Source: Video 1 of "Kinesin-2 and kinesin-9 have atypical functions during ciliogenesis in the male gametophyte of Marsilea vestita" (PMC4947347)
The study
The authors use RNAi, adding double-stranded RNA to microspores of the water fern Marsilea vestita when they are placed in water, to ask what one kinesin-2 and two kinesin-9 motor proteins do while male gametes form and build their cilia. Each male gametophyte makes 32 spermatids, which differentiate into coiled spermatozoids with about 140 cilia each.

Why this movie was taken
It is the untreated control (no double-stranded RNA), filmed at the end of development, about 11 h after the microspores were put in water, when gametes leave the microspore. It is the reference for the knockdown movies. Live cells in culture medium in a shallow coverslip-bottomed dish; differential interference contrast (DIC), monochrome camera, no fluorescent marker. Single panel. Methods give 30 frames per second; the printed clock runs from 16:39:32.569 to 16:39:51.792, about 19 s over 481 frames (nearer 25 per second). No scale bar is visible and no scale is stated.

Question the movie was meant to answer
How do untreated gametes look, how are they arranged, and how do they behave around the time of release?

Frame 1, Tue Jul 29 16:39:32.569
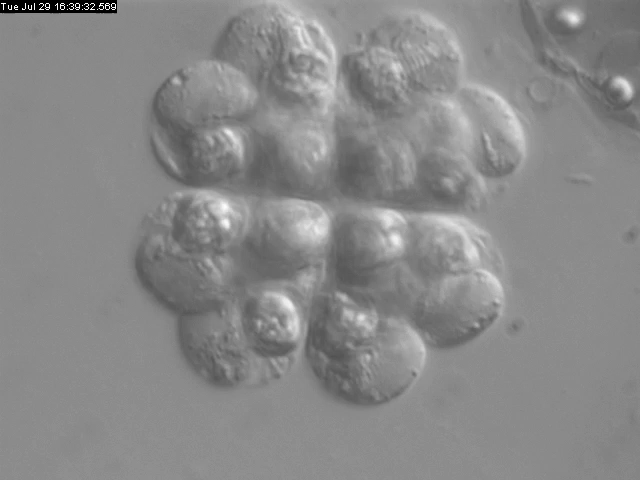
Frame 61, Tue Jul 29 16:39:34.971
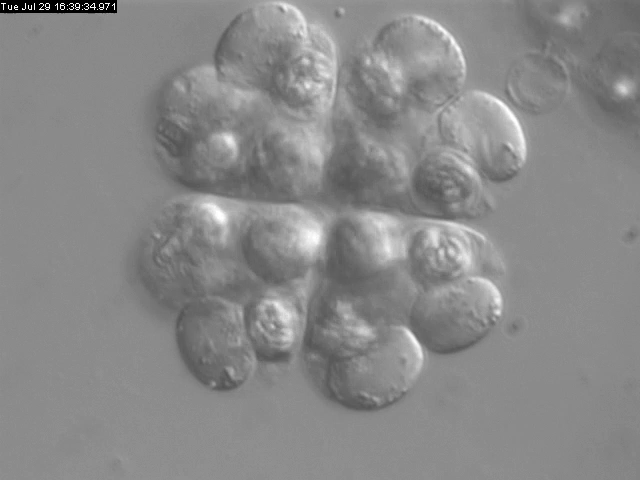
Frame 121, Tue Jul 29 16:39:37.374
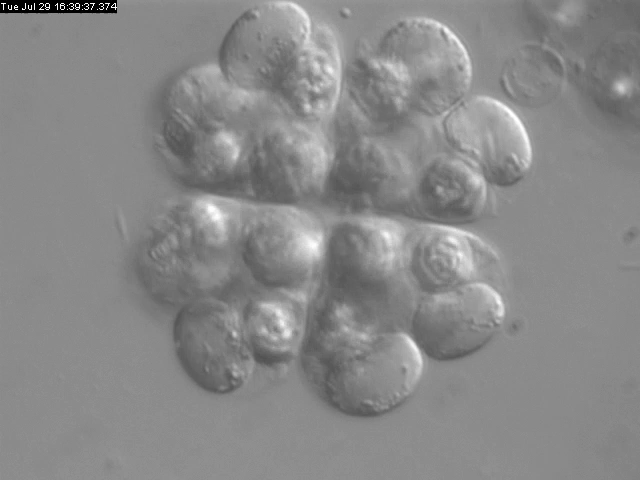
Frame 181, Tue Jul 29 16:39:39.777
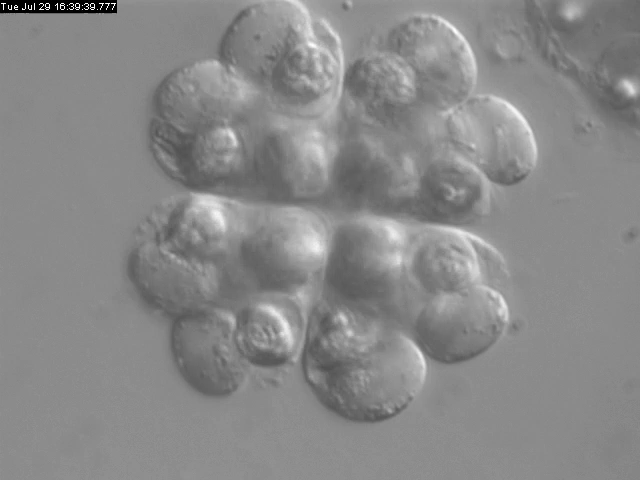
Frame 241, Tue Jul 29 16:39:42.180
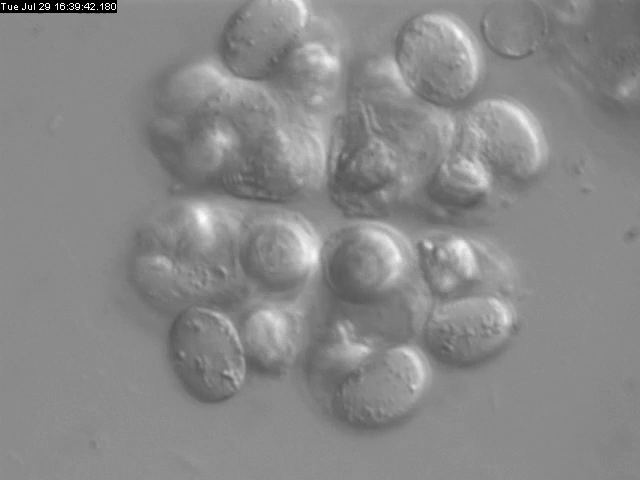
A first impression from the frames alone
Gametes spin in place for many seconds before release, and the spin quickens at a similar pace across the cluster. Seen: the same views recur in each gamete about every 0.40 s at the start, 0.36 s near 37 s on the clock, 0.32 s near 42 s and 0.28 s by 44-46 s, while the gametes stay in their places. Early on, six gametes followed separately shared nearly the same repeat. Inference: motility starts well before escape, so release is probably limited by confinement rather than by cilia switching on. A similar period and quickening in separate compartments suggests a shared cause, such as medium entering, loosening of the matrix, an ion or ATP change, or lamp heating. This gives the knockdown movies a measurable phenotype: spin rate before release.

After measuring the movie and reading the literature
Caged fern sperm spin faster before escape
In one cluster of water-fern sperm, 11 of 12 that were measured turned in place inside their sacs faster and faster over about twelve seconds before escape, from a median of about 2.5 to about 4 repeats per second; the cause is untested.

What could not be tested comes first. The cause needs changed viscosity, controlled light and imaging of the ciliary beat; repetition needs a second untreated cluster. None exists in the five other movies opened. What follows is one cluster.

A male gametophyte of the water fern Marsilea pushes its sperm out in clusters, each sperm still in a thin sac of cytoplasm. This control movie begins with such a cluster outside the spore wall and ends as it disperses.

The first reader said that the gametes turn in place and faster with time. The pixels agree in 11 of 12 gametes measured. Their repeat shortened from 9.0-11.6 frames to about 6-7. By the burned-in clock the median rises from 2.5 Hz near frame 30 to 3.1 near 180 and about 4.2 by 345. Slopes are positive in 11 of 11, and shuffled frames, background and residual bodies give nothing. Four well-followed gametes agree with moving windows; three other trackers drifted. The twelfth gamete gave no clean repeat. Two cells read low during refocusing, one slowed slightly, and whole-frame snapping makes the end values look more alike than they are.

One repeat is a full turn in the three of eight gametes where rotation could be read, most clearly 51 degrees per frame in one end-on cell. One side-on cell may repeat every half turn. Aliasing is unlikely because eleven cells would have to match to about 1%.

After the first departure, four of six followed gametes hold about six frames. This is not a shared plateau: one cell levels off by frame 210 and three still rise at 345.

The cause is open. Loosening of sacs and matrix, lowering drag, fits the spreading seen, but the measured spreading is rough and lags the spin. A shared ramp in ciliary output is nearly as likely. Lamp heating is less so: brightness is steady, and one free control gamete shows no sustained quickening in 15 s, on another day.

The source paper already says of this movie that each spermatozoid 'rapidly spins in place, presumably in order to break free'. The passages read and Figs 4 and 5 give no rate. In moss, sperm begin rotating seconds after the mass is released, with no rate ramp in the passages read. Searches found none elsewhere, but older fern work is poorly covered.

Verdict: spin before release is known; its quickening, in 11 of 12 measured gametes of one cluster, is real and I did not find it reported.

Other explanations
1. Ciliary output still ramping (ATP, calcium, pH, maturation) on a shared clock or trigger: about 40%. For: development is synchronous and the spin rise leads the measured spreading. Against: no direct evidence; torque and drag cannot be separated here.
2. Lamp heating or a light response: about 10%. For: shared; lamp-on time unknown. Against: mean brightness is steady; the single free gamete of V2 keeps a 15-18 frame repeat for 15 s, with no sustained quickening even after image brightness stepped from 78 to 93. That is one cell, another day, already free, so not excluded.
3. Aliasing from a turn above 20 Hz: about 3%. Eleven cells would have to agree to about 0.2 Hz (about 1%). A check cannot exclude it, since -51 equals +309 degrees. High-speed film needed.
4. Timing, splice, focus or cell-switching artefact: about 2%. Even clock, same sites, flat controls; similar focus planes at frames 10-60, 165-215 and 302-343 give successively shorter repeats.
5. Half-turn repeats: could halve absolute rates in some side views (BRlow), not remove the quickening.

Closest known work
Nearest: PMC4947347 (source, opened): same movie; reports spinning in place inside the wall before escape. Left as new: the rate, its rise in 11 of 12 measured gametes, and the shared time course.
PMC11132054 (moss, opened): sperm 'started rotating aimlessly in irregular circles a few seconds after release' and later leave the mass. Same: rotation in a released mass before free swimming. Differs: biflagellate sperm, no sac described, no rate ramp in passages read.
PMC5424408 (moss sperm microscopy, opened): release in a matrix; no rotation rate in passages read.
PMC11312401 (listing only): pH raises beat frequency of isolated mouse cilia; a precedent for rival 1.
PMC5607191 and PMC11638089 (listing only): flagella and hatching in Chlamydomonas.
Older fern work is mostly outside the open set, so not finding it is weak evidence.

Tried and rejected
Autocorrelation with 21-frame detrending failed on free V2; shift-tolerant matching recovers 15-18 frames, with weak extra peaks at 9-10 frames late. V3: 6 hits, all at the edge of the search range (12.5-12.95 sampled frames) and weak, so counted as no result, not as absence of spin. V5 (weak 7-9), V6 (irregular 14-33) and V7 (about 18 late) are unreliable because gametes leave focus or field. Cluster-area mask was spoilt by debris. Pair distances are only rough. First polar fit chose off-centre positions. Handedness dropped. Confined versus free rate not compared: different days, possible half-turn symmetry. My earlier claim of a shared plateau before escape was dropped after rechecking checks.

